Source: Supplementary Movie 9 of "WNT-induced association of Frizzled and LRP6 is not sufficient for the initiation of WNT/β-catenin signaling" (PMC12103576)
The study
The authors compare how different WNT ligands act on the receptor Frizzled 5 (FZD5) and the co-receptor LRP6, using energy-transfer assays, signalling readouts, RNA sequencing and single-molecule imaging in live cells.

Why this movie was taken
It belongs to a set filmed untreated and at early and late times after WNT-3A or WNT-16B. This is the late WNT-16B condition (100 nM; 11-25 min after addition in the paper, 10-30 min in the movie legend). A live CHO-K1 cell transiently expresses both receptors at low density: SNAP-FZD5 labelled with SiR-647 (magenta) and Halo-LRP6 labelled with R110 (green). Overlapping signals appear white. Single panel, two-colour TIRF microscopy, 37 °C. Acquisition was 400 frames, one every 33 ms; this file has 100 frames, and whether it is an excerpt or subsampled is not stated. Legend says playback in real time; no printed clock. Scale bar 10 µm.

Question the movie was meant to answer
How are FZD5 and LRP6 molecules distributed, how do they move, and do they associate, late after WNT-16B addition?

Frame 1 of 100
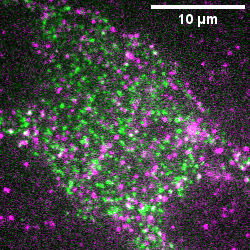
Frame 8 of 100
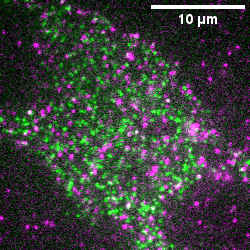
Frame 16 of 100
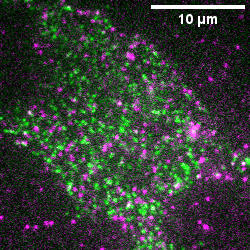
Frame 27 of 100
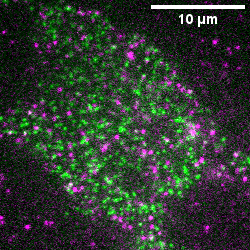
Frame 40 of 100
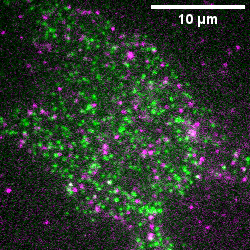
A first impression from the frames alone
One long oblique structure appears to carry FZD5 at one end and LRP6 in the middle, and briefly shows as a continuous streak. Seen in frames: the FZD5 doublet or group treated in the notes as an isolated confined site lies on the same oblique axis as a persistent mixed LRP6/FZD5 haze roughly 2-3 µm away. A further FZD5 site (frames 12-32 and 46-57) lies near the extension of that axis. The elements hold place from start to end. Around frames 85-94, clearest in 88, a faint streak joins the doublet to the haze, FZD5-rich at the upper end and LRP6-rich at the lower. Inference: these may be parts of one elongated object near the membrane, such as a tubular endosome, a membrane fold, or receptors held along an adhesion or cytoskeletal fibre, with the two receptors segregated along it. If so, some apparently independent confined FZD5 sites belong to a shared compartment, and receptor sorting would replace pairing as the explanation.

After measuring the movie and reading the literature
Apparent FZD5–LRP6 line looks like separate sites
In one cell, two fixed receptor-rich spots and a few nearby molecules line up and look briefly joined, but there is no lasting link between them in either colour, and equally strong late bridges occur between unrelated spots in the same cell and in three of four other movies.

Whether these spots share a membrane cannot be tested here: there is no membrane or organelle marker, and the claim rests on one line in one cell. What can be tested is whether the pixels show a link.

The parts are real. The FZD5 doublet and the mixed haze lie about 2.5 µm apart and hold place without measurable drift. The doublet is elongated near the axis, and the haze holds both receptors to the end.

A lasting link is not seen. In frames 16-50 the LRP6 signal between them is lower than its flanks, at the 7th percentile of 1,413 comparable lines. In frames 80-95 it does rise above them, at the 97th percentile for the mean and above the 99th for the minimum. Those frames were picked after the streak was noticed; when every line is allowed its best window, 180 of 1,413 have as strong a mean and 71 as strong a minimum. Bridges as strong on both measures in frames 80-95 occur on 6 of 1,413 lines in this cell and 14 of 5,215 in four other movies, including the untreated cell and the b2AR control, though none in WNT-3A late.

FZD5 shows no clear bridge when the streak is visible: 58th percentile in frames 80-95. Some values go the other way. Frames 51-100 are weakly positive (80th percentile, minimum 92nd), and its best window reaches the 98th, which I put down to one spot lost by frame 15. Injected 40-unit ridges were mostly found in FZD5 but 10-unit ridges mostly missed, so a dim tube remains possible. The two ends do not fluctuate together, but independently bleaching molecules on one tube need not. Third sites near such an axis are common: 31-57% of pairs.

The best reading, an inference, is separate fixed sites with LRP6 arriving in the gap late; the arriving molecules were not individually tracked. Some fixed magenta spots may be dye on the glass.

The paper passages, Figs 4-6 and Supp. Fig. 10 show no such structure. Two side points matter for reuse, both from this one cell. The largest co-locomotion patch in the authors' tracking movie coincides with the unresolved haze; its effect on published statistics is unknown. And that movie's colours match the opposite raw channels in frame 1.

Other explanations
1. One tubular endosome, fold or fibre with segregated receptors, about 8%. For: doublet orientation, mixed haze, late LRP6 tail, weak FZD5 signal in 51-100. Against: no LRP6 ridge in frames 16-50, no clear FZD5 ridge in 80-95. A dim or late-forming tube stays possible.
2. Dye stuck to the glass makes some fixed FZD5 spots; possible, unquantified. For: fixed magenta spots outside the cell; documented artefact (PMC3774629). Against: it does not explain the haze, which contains LRP6.
3. Intracellular labelled receptor makes the haze; possible. For: permeable BG-SiR labels intracellular SNAP receptor (PMC8163392). Against: the permeability of the label used here was not established.
4. Bleed-through or misregistration, under 3%. Against: doublet nearly absent in green in most bins (3-8 units), but its green value is 28-17 in frames 1-10 and ~20 in frames 71-80, so not zero throughout; paper states ~20 nm registration.

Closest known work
Nearest, opened: PMC12103576 (the source): same receptors, confined and co-confined; no shared elongated compartment. What would be new is one structure with FZD5 and LRP6 segregated along it, and that is not supported. PMC4163645 (opened): Wnt-Fz-Lrp6 complex follows a Rab-positive endocytic path in zebrafish; shared endocytosis, no segregated line. PMC4748333 (opened): Fzd7 internalised to SNX27/EEA1 endosomes; one receptor. PMC3774629 (opened): non-specific dye binding gives immobile spots. PMC8163392 (opened): permeable SNAP dye labels intracellular receptor. PMC12095580 (not opened): AP2 in Wnt signalosome assembly.

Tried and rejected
Drift and duplicated frames: not the cause. Lasting LRP6 ridge: absent in 16-50. Clear FZD5 ridge in 80-95: not found, including narrower window and bent path. Choice of frames: best-of-13-windows test lowers LRP6 from the 97th to the 87th percentile (minimum to 95th) but puts FZD5 at the 98th. Same test in 4 other movies. Third-site alignment: common. Co-fluctuation: null, weak. First fit of the tracking movie hit its search limit; repeated. Earlier wording that the LRP6 path was "dark" is withdrawn: it was no brighter than its flanks.

